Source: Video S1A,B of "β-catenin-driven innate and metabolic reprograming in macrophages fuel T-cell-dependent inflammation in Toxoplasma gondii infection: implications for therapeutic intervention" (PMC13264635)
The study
The authors infect mouse macrophages with the parasite T. gondii, a single-celled organism that lives inside host cells, and ask what the host signalling protein β-catenin does during infection. They compare macrophages from β-catenin-flox control mice with macrophages from mice in which β-catenin is deleted in macrophages.

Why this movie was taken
To follow parasites and living host cells together over the course of an infection. Left panel (A): control macrophages (MΦ β-cat-FL/FL) with T. gondii. Right panel (B): macrophages lacking β-catenin (CD11b-MΦ β-cat-/-) with T. gondii. Green is most likely GFP made by the parasites (the study uses a GFP-expressing RH strain; the caption does not say). Grey appears to be a transmitted-light view of the cells. Printed labels give hours after infection as ranges, from 1-3 h to 24-30 h, so the movie is probably joined from separate time windows. The frame interval and scale are not given.

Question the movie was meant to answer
How do the parasites and the host macrophages behave over about 30 h of infection, and does this differ when the macrophages lack β-catenin?

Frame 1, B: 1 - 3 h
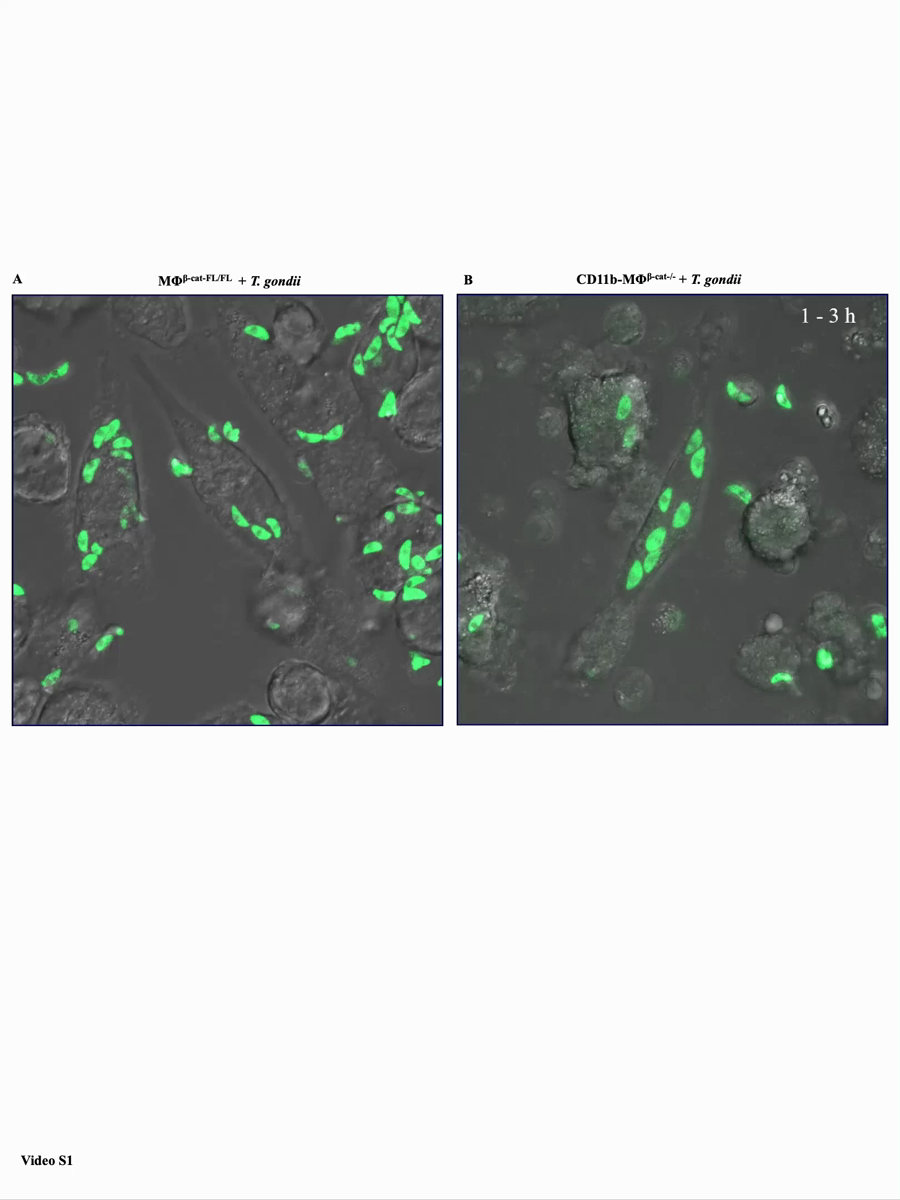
Toxoplasma tachyzoites are establishing themselves in macrophages, cells that would normally engulf and destroy microbes. From other work, a tachyzoite glides on its own actin-myosin motor, squeezes in through a tight junction it builds with the host membrane, and lives in a parasitophorous vacuole that avoids lysosomes. There it divides by endodyogeny, two daughters forming inside each mother, roughly every 6-8 h in the RH strain, until the progeny break out and lyse the host. Macrophages can counter by attacking the vacuole or by dying early. β-catenin acts in Wnt-driven transcription and in cell adhesion; the experiment asks whether losing it shifts this contest.

At 1-3 h, most parasites are still single, GFP-filled crescents or ovals rather than rosettes. Several control macrophages carry many, scattered along their edges; at this stage that probably reflects repeated invasion rather than replication, though some could be attached outside. One spindle-shaped β-catenin-deficient macrophage holds about seven in a file, while its rounded, granular neighbours have few. Those rounded cells may be stressed or loosely attached, but one field cannot tie this to the missing gene, since cell density and parasite dose also appear to differ. Both genotypes evidently permit parasite association, and probably entry.

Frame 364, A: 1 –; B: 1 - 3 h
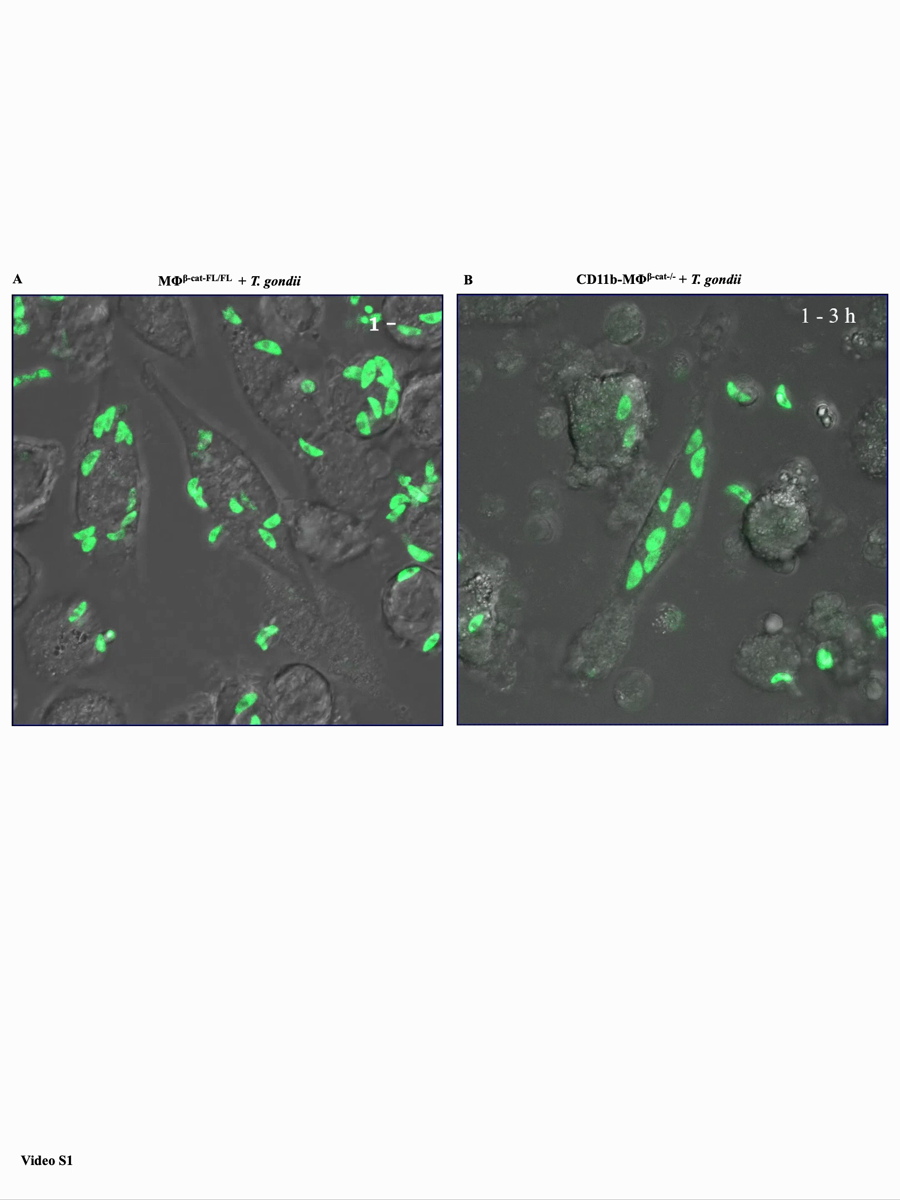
Control macrophages stay mobile while carrying their parasites, and infection has not yet reached visible multiplication. The central spindle-shaped cell draws out a long process at its lower end. The rounded neighbour at that tip is lost from view, and a macrophage holding two GFP ovals, possibly the same one, settles and flattens against the spindle cell's flank. Such crawling depends on host actin, so this parasite load has not immobilised these cells.

Tachyzoites are still testing host surfaces. On the macrophage beside the spindle cell, one projects from the edge, swings outward, straddles the margin with a thin tail inside, and is then gone, while dim GFP bodies lie along the same flank within. That could be a failed entry, a late entry or a parasite leaving; no constriction is resolved. Crescents at the spindle cell's upper margin also reorient at each step, as gliding or loosely attached parasites would, whereas those deeper in both hosts move less and could be carried by host flow.

Most remain single crescents, as expected before a first division. Dim, broken GFP in both cells could be parasite damage or parasites out of focus. The β-catenin-deficient panel is a held image, so its stillness says nothing about the mutant cells' motility.

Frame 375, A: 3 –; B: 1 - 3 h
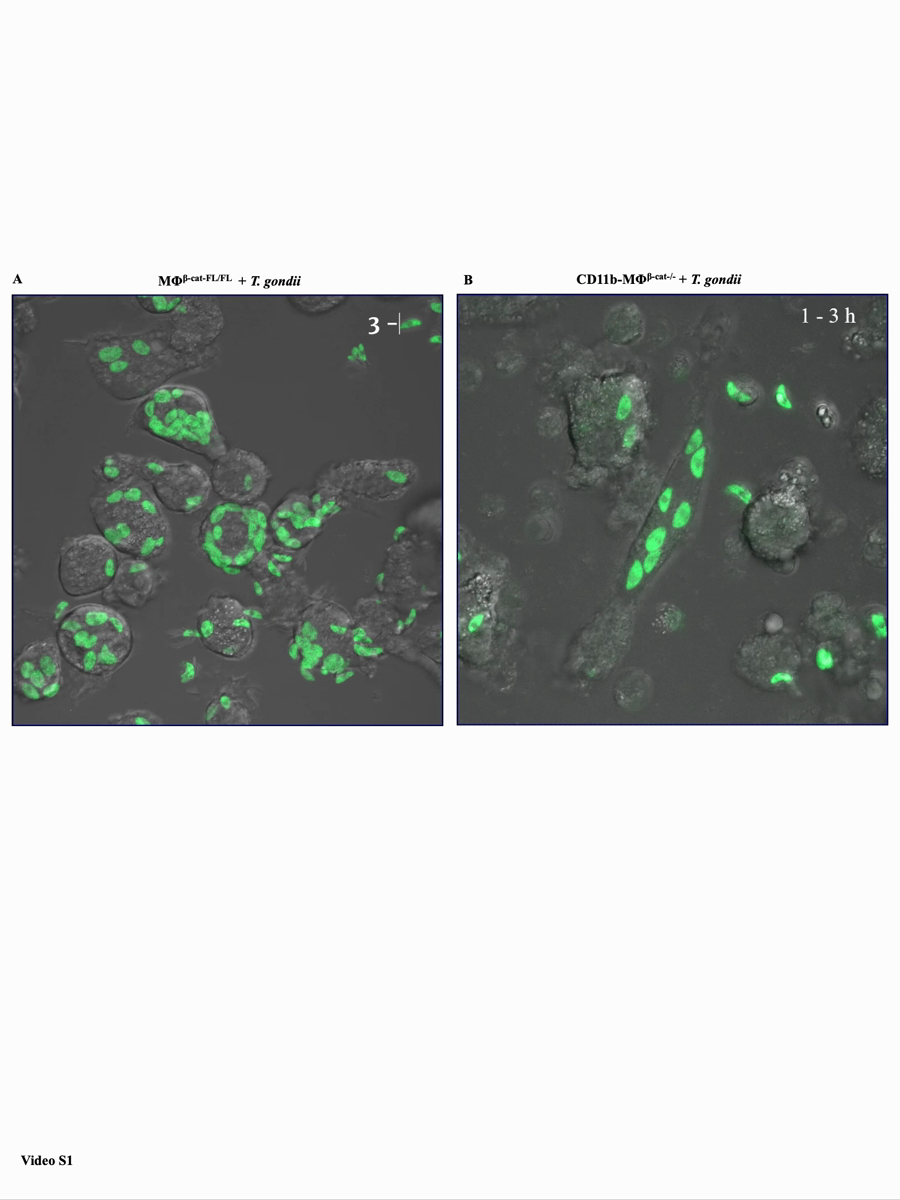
The control infection is now sampled from 3 h onward, in what appears to be a different field, so no individual macrophage can be followed from the previous one. Here parasites crowd many macrophages as plump ovals, some side by side in pairs, while slender crescents remain between cells. That fits tachyzoites settled in vacuoles, with some perhaps entering their first division. However, at 6-8 h per cycle, division alone could not produce the dozen or more in the fullest cells this early; repeated invasion must account for most of them.

In one rounded macrophage, parasites form a ring around a clear centre, probably the nucleus, as vacuoles often gather near the host nucleus in other cells. Neighbours hold only one or two, so the burden is very uneven. Most hosts are rounder than the earlier spread cells, which could reflect infection stress or simply a different field. Many keep intact outlines, so heavy loads have not yet lysed them.

The β-catenin-deficient panel is still held at 1-3 h, so the genotypes cannot be compared here.

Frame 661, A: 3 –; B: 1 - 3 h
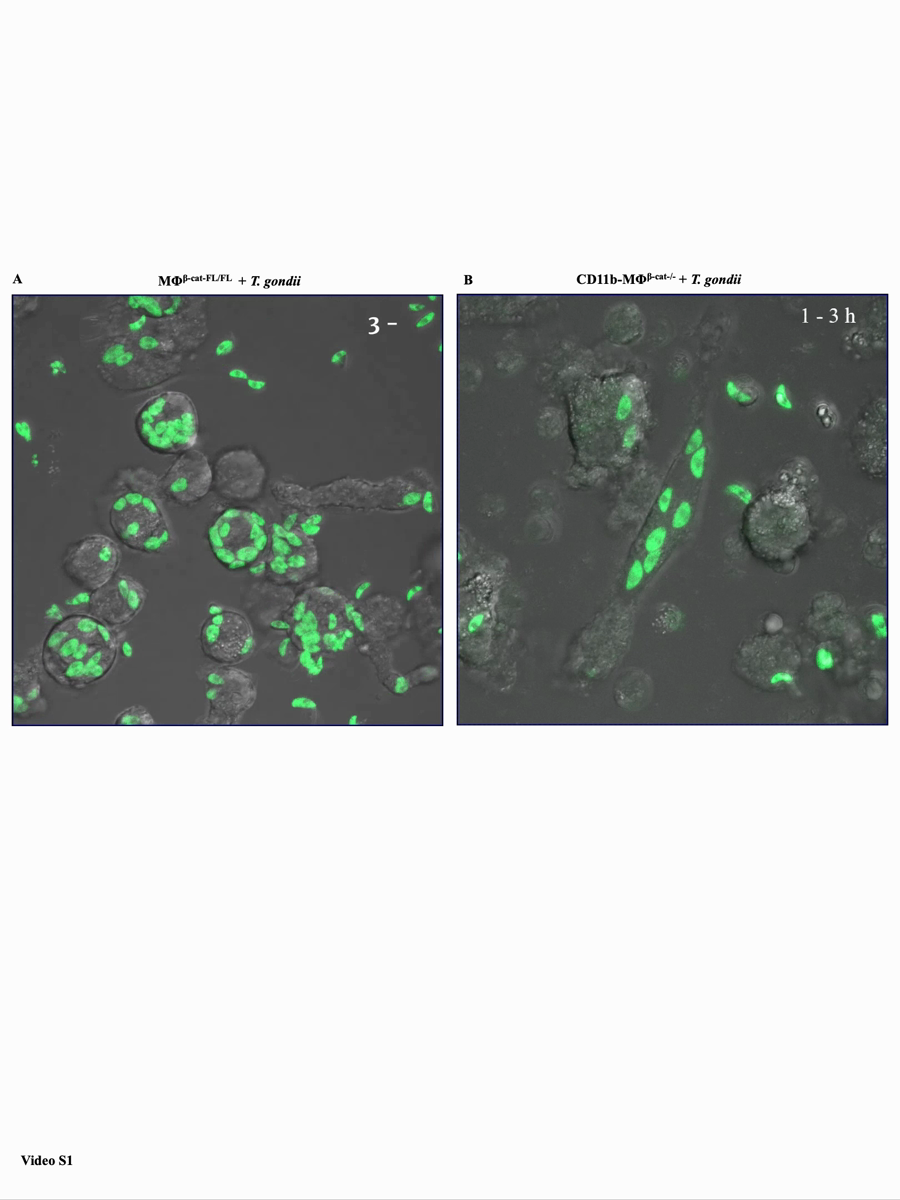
The infection of the control macrophages is mostly holding steady inside the cells, while more free tachyzoites appear around them; the full label gives this window as 3-8 h. The ring-bearing macrophage keeps a similar crowd of parasites around its clear centre, with no clear rosettes or obvious rise in number, so a completed round of division is not evident. Its persistence fits vacuoles held around the nucleus.

The hosts still remodel their actin cytoskeleton: the heavily loaded teardrop-shaped macrophage retracts its tail and rounds up, while the elongated one stretches into a long process with parasites at its tip. Heavy load alone therefore need not dictate shape.

Crescents gather in the open spaces, some in pairs or star-like clumps, and others bristle from the margin of the most crowded host. They could be late-settling, detached or escaped parasites, but no host is seen bursting. Near the lower left group, a small macrophage appears empty whenever it lifts out of focus and shows GFP ovals each time it comes back, so its parasites were probably there throughout rather than newly acquired. A free crescent ends against its edge without evident entry. The mutant panel remains held.

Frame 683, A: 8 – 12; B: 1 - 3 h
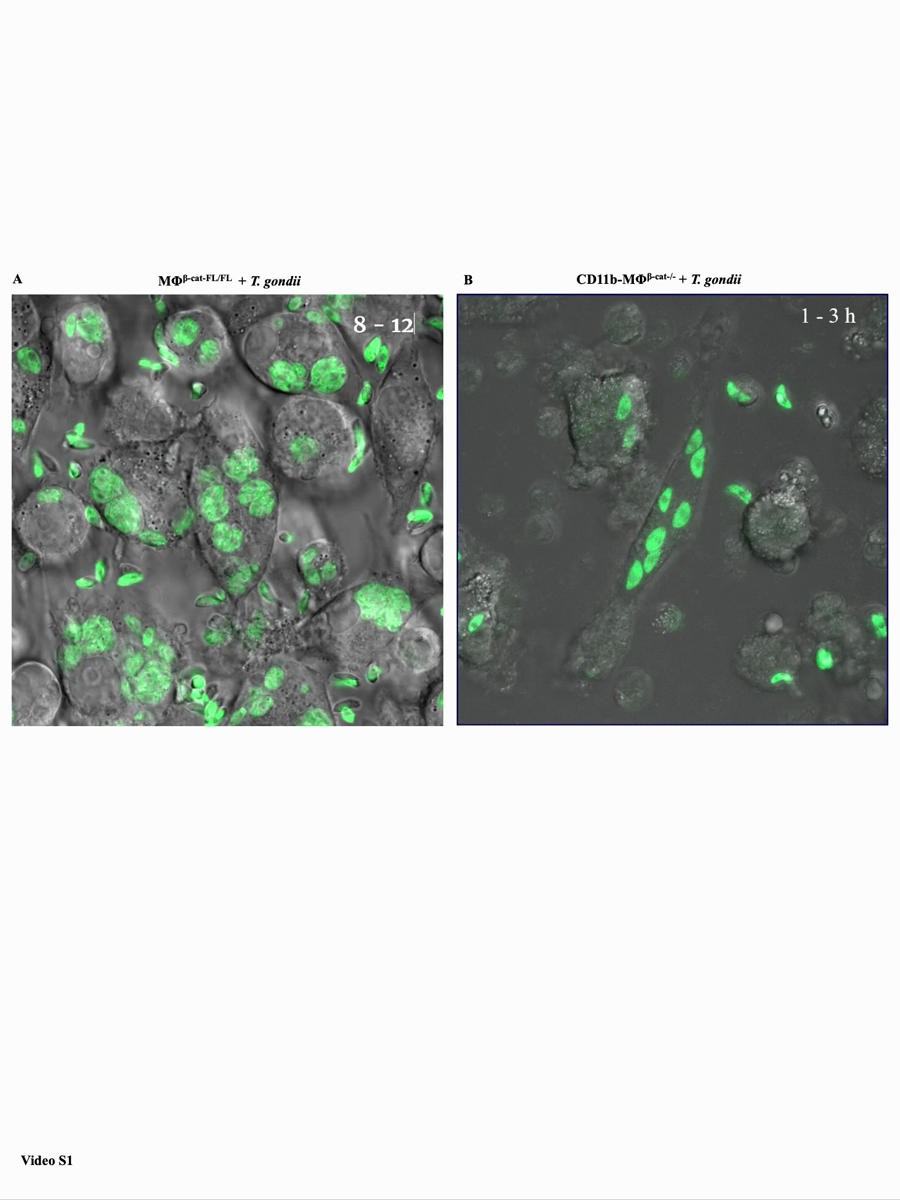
Replication is now plain in the control macrophages: tachyzoites that had been mostly separate ovals are now packed into large, round, mottled clusters, the appearance expected of parasitophorous vacuoles filled by repeated endodyogeny. This is a new field, so no vacuole can be traced back to its founder. The central elongated macrophage holds at least five clusters, fitting several invasions that each founded its own vacuole.

The clusters look fuller than the two to four progeny expected by 8-12 h at 6-8 h per cycle. Individual parasites are not counted reliably, so this could mean faster division, overlapping or jointly occupied vacuoles, or a loosely defined time window.

Most hosts keep clear outlines, and some still show a round nucleus beside the vacuoles, so they are accommodating this growth. Not all are, however: one host has a frayed, blebbed margin around a clear nucleus, with separate parasites lying among its vacuoles, and a granular patch beside the central cell has no outline at all. These are probably cells breaking down, so some lysis may already have happened. Slender crescents between cells may have come from such hosts or may never have entered; no egress is seen. The mutant panel remains held at 1-3 h.

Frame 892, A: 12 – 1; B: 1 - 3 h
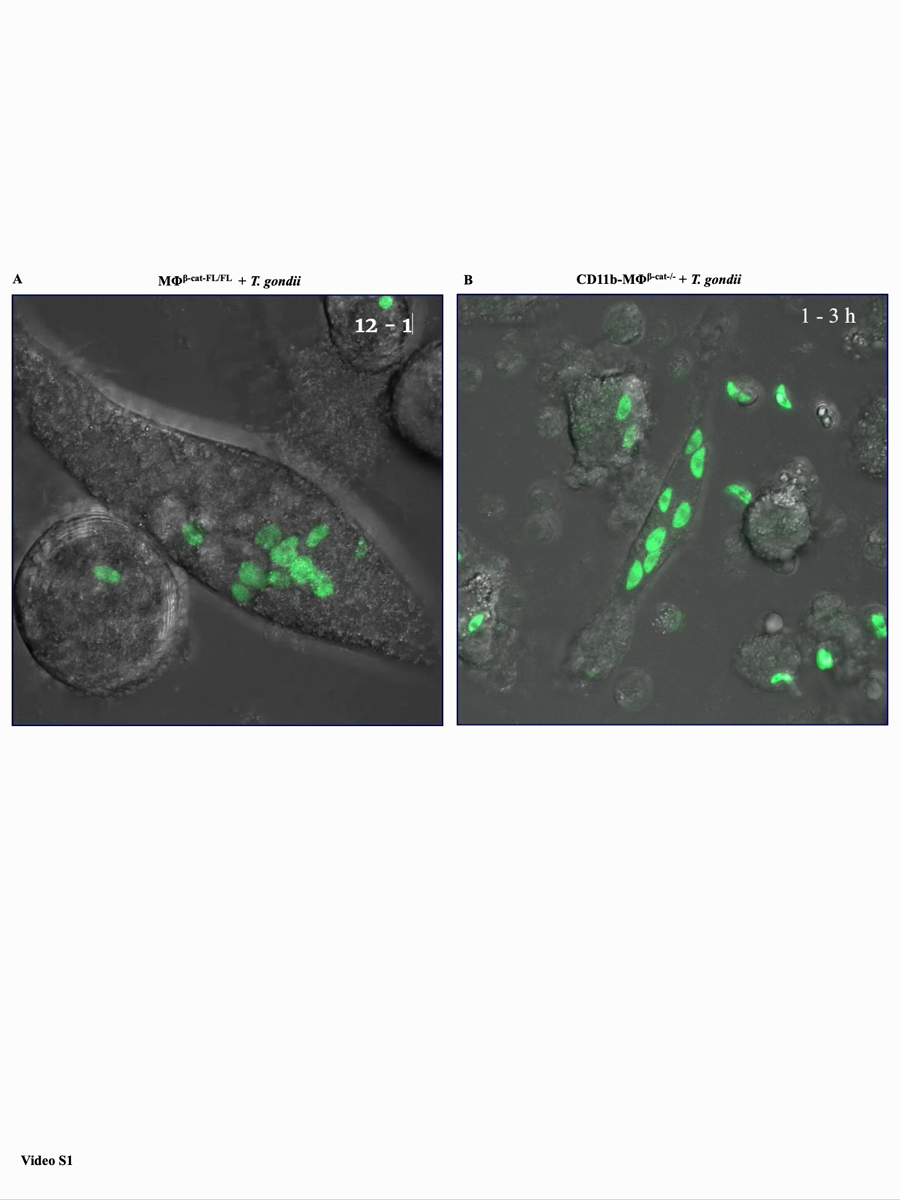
The control infection looks much lighter in this window, which starts at 12 h, but this is a new field with far fewer cells, so it does not show that macrophages cleared their parasites. The 8-12 h field was a single held image until the switch, so it could not have shown vacuole growth or egress.

A large spindle-shaped macrophage now holds about ten small GFP-positive ovals, several clumped irregularly and a few apart, while its rounded neighbour has a single one. The clump could be progeny of a few rounds of endodyogeny, loosely arranged, or several vacuoles lying together. The lone parasite fits late entry, arrested growth or restriction by the host. The parasites also look small relative to these hosts and dimmer than before; damage is possible, but unusually large hosts, focus or imaging settings could also explain it.

Both cells keep smooth outlines, so neither has visibly lysed, and the spindle cell remains well spread. Infection outcome clearly varies among control macrophages. The mutant panel remains held.

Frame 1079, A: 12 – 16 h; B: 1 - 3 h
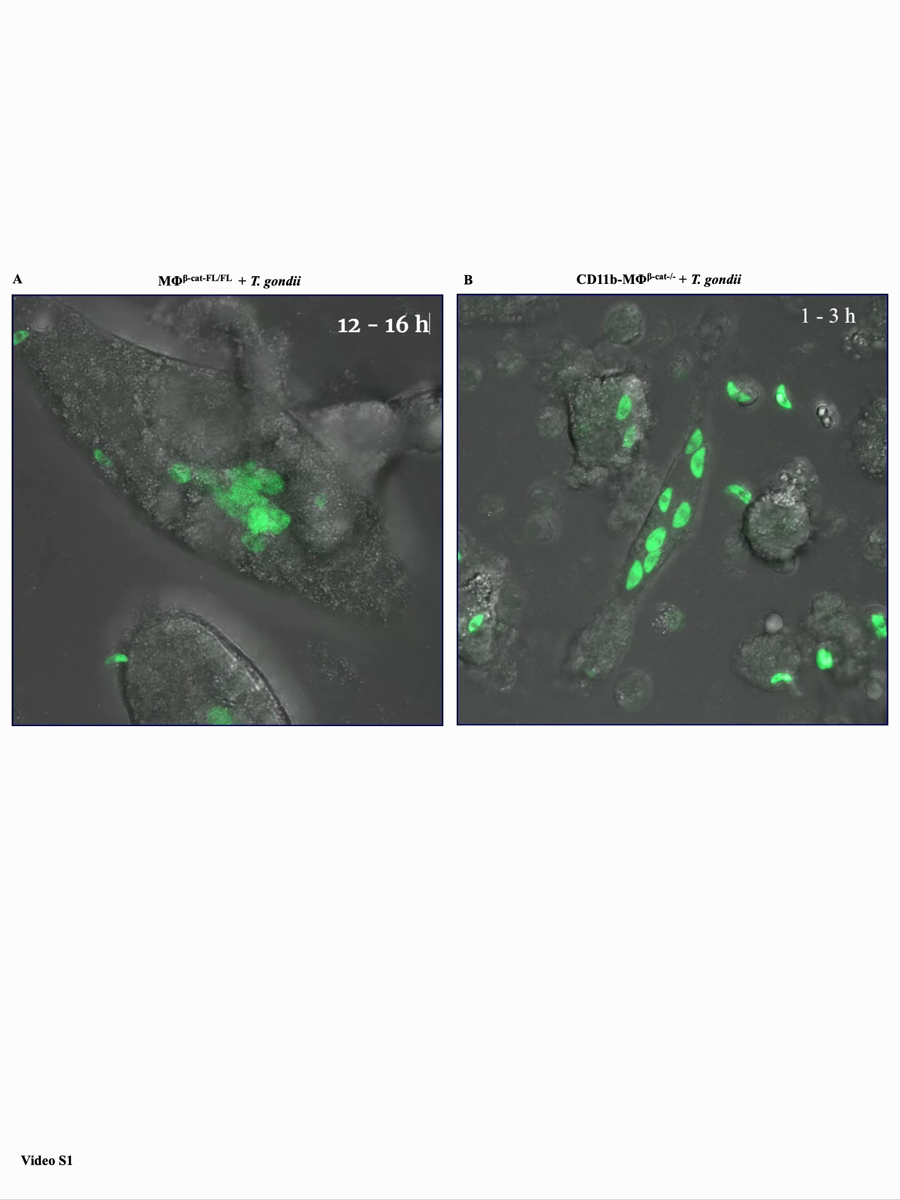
The control macrophages hold on to their infection without visible lysis while their neighbours keep moving around them. In the spindle-shaped host, the loose group of parasites becomes a compact, lobed mass beside a large smooth oval, probably the nucleus, then barely changes. Vacuoles drawn together by the host cytoskeleton, or further endodyogeny, could explain the tighter mass. However, the change comes in one step as the nucleus becomes visible, so a focus shift or time gap may contribute, and growth is not established.

The rounded neighbour separates from the spindle cell, elongates and drifts away. It shows further GFP-positive patches, so the earlier count of one parasite was probably too low, unless others have entered since. A bright crescent later appears at its edge, perhaps an attaching tachyzoite.

Another macrophage, with little evident GFP of its own, extends broad processes across the spindle cell, showing active motility; neither engulfment nor parasite transfer is visible. The mutant panel remains held.

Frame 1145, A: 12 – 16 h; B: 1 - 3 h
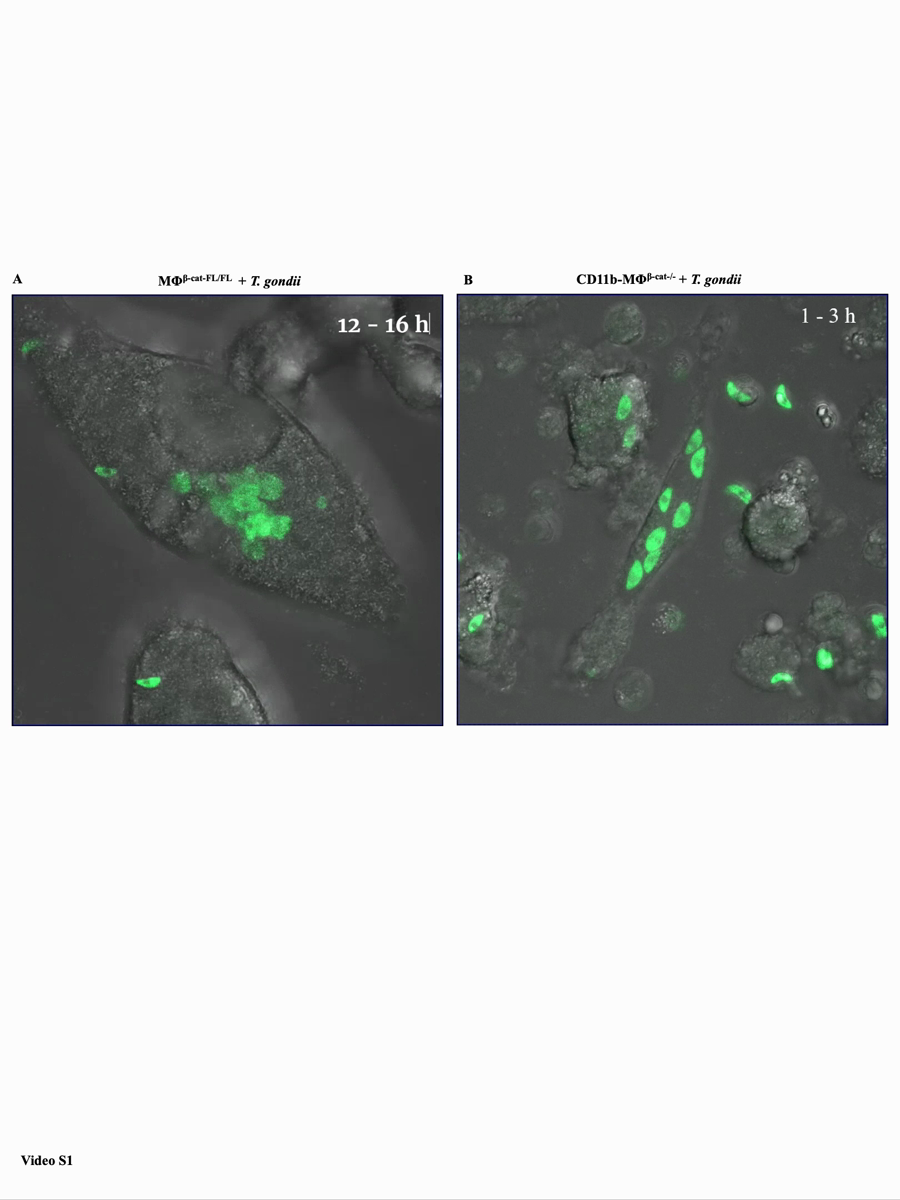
The control macrophages keep their parasites contained while a neighbour crawls away. The macrophage draped over the spindle-shaped host withdraws its processes and ends as rounded bodies along the far flank, leaving the host's outline and large nucleus clear. The lobed GFP mass beside that nucleus stays put with no evident gain in size, so the contact neither removed the parasites nor visibly damaged their host. A faint GFP patch that lay beneath the visitor also stays, so it probably belongs to the spindle cell.

At the lower macrophage, the bright crescent first projects from the edge, then turns along it and comes to lie inside the outline, where it keeps changing orientation. This fits late invasion by a motile tachyzoite. It could instead be riding on the surface as the host shifts and narrows, since no entry constriction is visible. This cell's dim GFP patch leaves the view as the cell moves, so its loss does not indicate killing. The mutant panel remains held.

